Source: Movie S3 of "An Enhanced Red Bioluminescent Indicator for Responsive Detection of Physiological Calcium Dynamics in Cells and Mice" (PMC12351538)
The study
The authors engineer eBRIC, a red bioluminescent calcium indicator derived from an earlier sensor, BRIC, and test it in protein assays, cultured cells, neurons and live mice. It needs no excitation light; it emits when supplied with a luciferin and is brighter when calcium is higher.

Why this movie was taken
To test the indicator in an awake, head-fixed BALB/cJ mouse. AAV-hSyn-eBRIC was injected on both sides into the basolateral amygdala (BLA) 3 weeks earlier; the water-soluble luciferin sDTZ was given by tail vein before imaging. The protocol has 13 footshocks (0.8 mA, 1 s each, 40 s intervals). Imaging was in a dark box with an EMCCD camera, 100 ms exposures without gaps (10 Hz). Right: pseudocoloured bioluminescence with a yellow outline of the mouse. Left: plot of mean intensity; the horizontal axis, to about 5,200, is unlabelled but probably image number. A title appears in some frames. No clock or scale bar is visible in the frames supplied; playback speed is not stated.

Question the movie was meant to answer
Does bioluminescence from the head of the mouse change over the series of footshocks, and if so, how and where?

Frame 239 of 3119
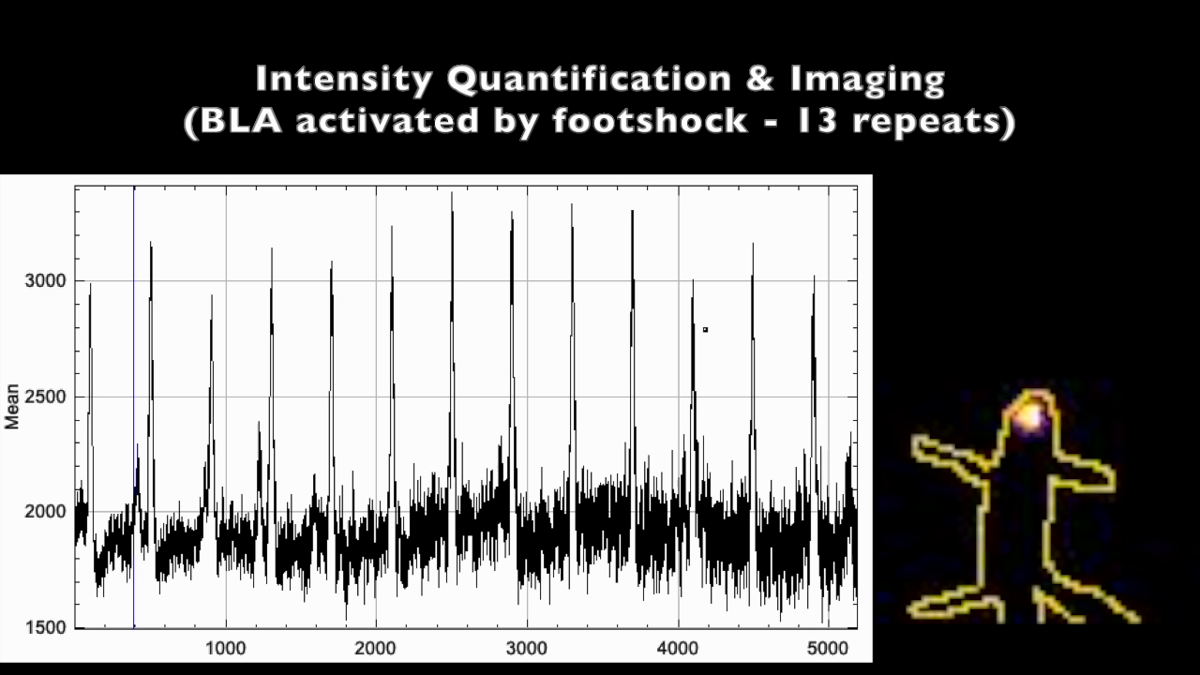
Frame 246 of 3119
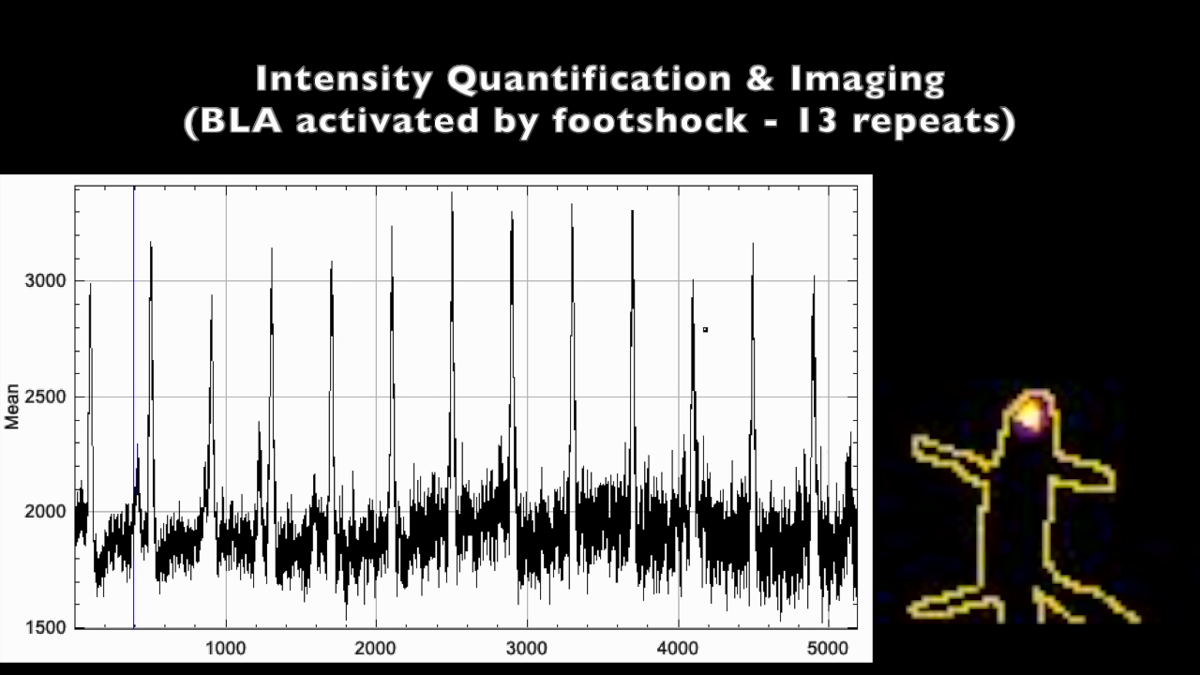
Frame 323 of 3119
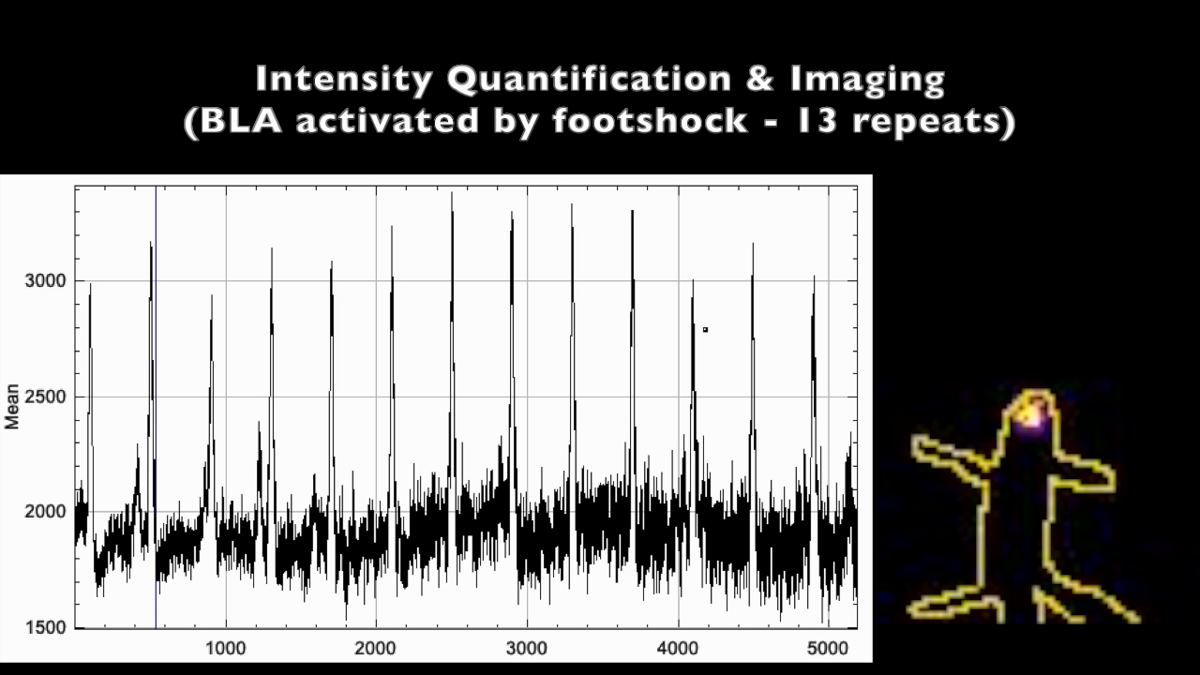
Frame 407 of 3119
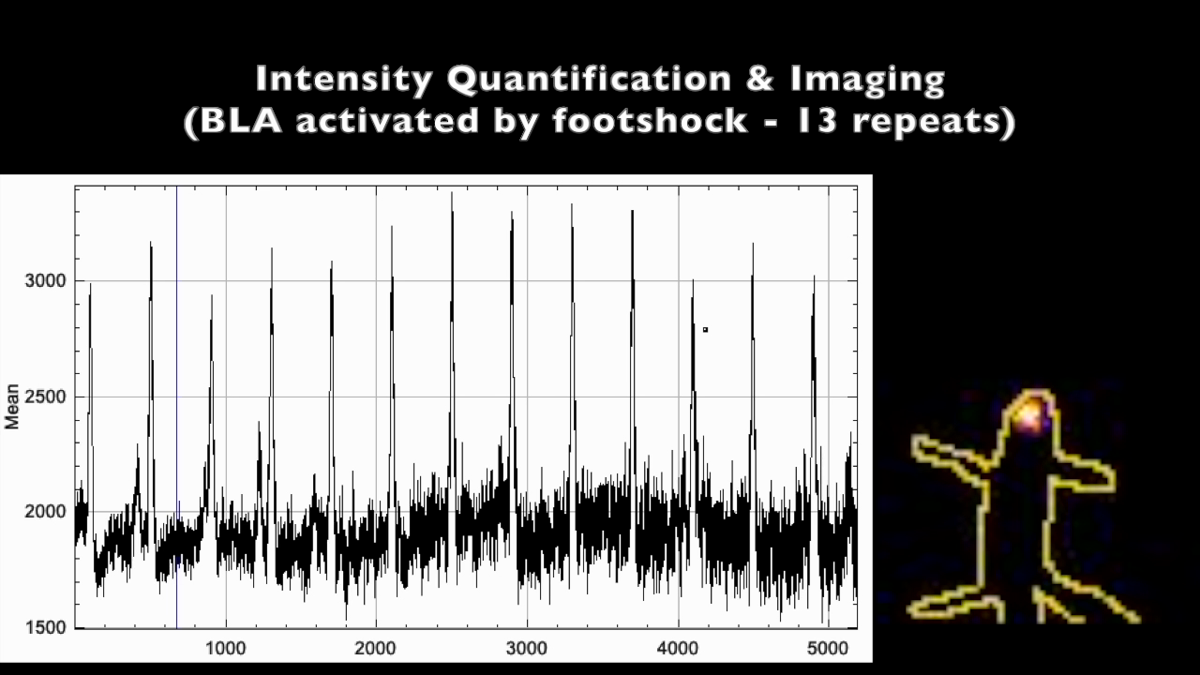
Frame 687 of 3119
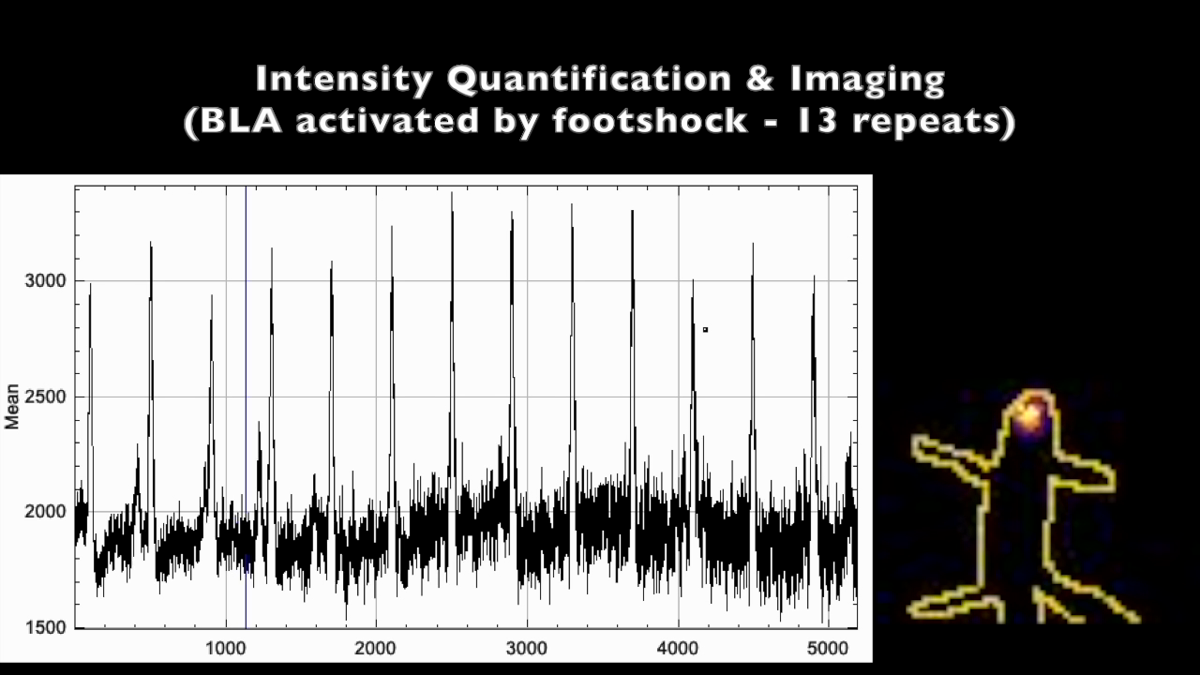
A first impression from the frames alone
BLA population brightens in discrete events with no scheduled shock. Seen: the trace rises to about 2,300-2,400, for roughly 2-5 s each, off the 40 s grid. The earlier full-frame notes record the head glow rising with these events. The last comes about 24 s after the final shock, so it does not lead into one. Inference: the sensor may be reading spontaneous, near-synchronous BLA recruitment, such as arousal, struggling or replay of the aversive state, at about a third of the shock amplitude. Such events would be a non-invasive readout of internal state beyond the evoked response. Motion or blood-flow change during struggling is the main alternative.

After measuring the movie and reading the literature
Small brain-glow surges between scheduled footshocks
In one awake mouse, the calcium-sensitive glow from the head rose for a few seconds seven times with no shock being given, mostly 4–11 s before the next one was due, and nothing in the data shows whether nerve cells, struggling or blood flow caused it.

The first reader's three events are there, but their cause is untested. No movement, pupil or heart record, no no-shock session and no matching calcium-insensitive movie accompany this one mouse; the other two movies are cultured cells.

Digitising the plotted trace puts the 13 shock peaks on a 40 s grid and clear off-grid rises at images 413, 1222 and about 5136, 10–14% above baseline and about 20–35% of a shock. Four weaker rises follow at 864, 1593, 2814 and 4041. All seven exceed the largest downward excursion, two of them narrowly. Head pixels brighten independently in 4 of 7 (413, 1222, 1593, 5136) and do not in the other three. The last event rises and falls with no shock following, so it is not a shock lead-in.

"Off the grid" is not the same as random. Six of seven come 29–36 s after a shock, and the late part of the interval is brighter than the middle in 10 of 12 intervals (p = 0.003). This was noticed after the fact. It does not look like learned expectation: the first event follows a single shock, all of the first four intervals contain an event but only two of the last eight, and the last event is early. Nor does it look like slow recovery from the post-shock dip, because early and middle windows do not differ (p = 0.30). Uncounted smaller bumps at 3510 and 4174 fall elsewhere in the interval. I leave the clustering unexplained.

Calcium is favoured, modestly. The single published BREP trace has no comparable multi-second rise, but it is a small panel, and the weaker events would be within its range. The same group warned in 2022 that motion and blood flow can cause artefacts in small changes.

The word BLA needs caution. The paper gives AP -3.4, ML ±1.25, DV -4.9; the earlier paper used AP -1.42, ML ±3, DV -5.6. By general anatomical knowledge the first is medial and posterior to the BLA; it may be a misprint. One blurred spot cannot identify the nucleus.

Fig. 5B plots the early events without comment and seems to stop before the last. The passages read report evoked responses only. Unstimulated, movement-linked bioluminescent calcium signals are known in zebrafish. What remains new is a description of seven rises in one mouse. Counting events in the authors' other eBRIC and BREP mice, with video and jittered intervals, would settle it.

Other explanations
1. Motion or struggling altering the light path without calcium change (~22%). For: named by the group; awake animal. Against: 1 BREP trace lacks such rises. Not excluded by the head centroid, since the spot is blurred and saturated and only about one frame per second was available.

2. Blood flow or luciferin delivery (~15%). For: 2–5 s scale; the post-shock dip (about -5 to -8% after shocks 1 and 2) could be vascular; authors list hemodynamic effects. Against: BREP should show it too.

3. Noise (~3% for the three named events; ~25% for 4041 and 2814, which head pixels do not support, and for 1593). For: 3 of 7 lack pixel support and the noise envelope grows late, as expected if a decaying signal is rescaled (procedure). Against: 7 of 7 exceed every negative excursion.

4. Anticipation of the periodic shock (~7%). For: 6 of 7 are late. Against: the first event follows only one shock; events get rarer, not commoner (4 of the first 4 intervals, 2 of the last 8); late z falls from 5.4 to 3.5; the last event is at 23.5 s.

5. Release from post-shock suppression (low). For: a dip follows shocks. Against: early and middle windows do not differ (p = 0.30), so suppression does not visibly last long enough.

6. Replay: no test possible with a single whole-head signal.

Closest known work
Nearest opened: PMC9270435, BRIC in the same 13-shock protocol with BREP control. Same assay; the passages read report evoked responses only and warn of motion and blood-flow artefacts for small changes. Left as new: only the description of off-schedule rises in one eBRIC mouse.

PMC12791009 CaBLAM (passages opened): bioluminescent calcium rises with spontaneous tail movements in head-fixed zebrafish; evoked responses in awake mice. Same kind of unstimulated event, with movement measured; different animal and cells.

PMC5227703 (passages opened): basal amygdala and striatum field-potential changes near the expected shock time in trained rats. Bears on rival 4; cued and well trained.

PMC11744661 (searched by keyword): sDTZ luciferin with BREP in freely moving mice; no footshock passage found.

PMC4865267 (abstract opening only): footshock recapitulates spontaneous BLA membrane activity under anaesthesia.

PMC8802326 (abstract opening only): fidgeting and arousal drive spontaneous neural and hemodynamic signals in awake imaging.

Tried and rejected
First digitisation was corrupted by axis ticks, gridlines and a stray dot; the apparent large events at images 28 and 5162 in a check were edge ticks, removed in a check. Smaller bumps not counted: 41 (z 8.7, before any shock, so raised glow also occurs without a preceding shock in the recording), 3510 (z 7.3, 21 s after a shock, mid-interval), 4844 (z 6.5, late) and 4174 (z 6.2, 7 s after a shock, beside the removed dot); they are below the negative limit of 9.2. Two of these (3510, 4174) would weaken the late clustering if real. The circular-shift result in a check (0 of 20,000) is biased by the post-shock dip and not relied on. Head-pixel support failed for 3 of 7 events. A slow-recovery reading, favoured in my first draft, is not supported by early against middle (p = 0.30). A check gave no output; rerun as a check. BREP could only be read by eye. Searches found no direct match, which is weak evidence.

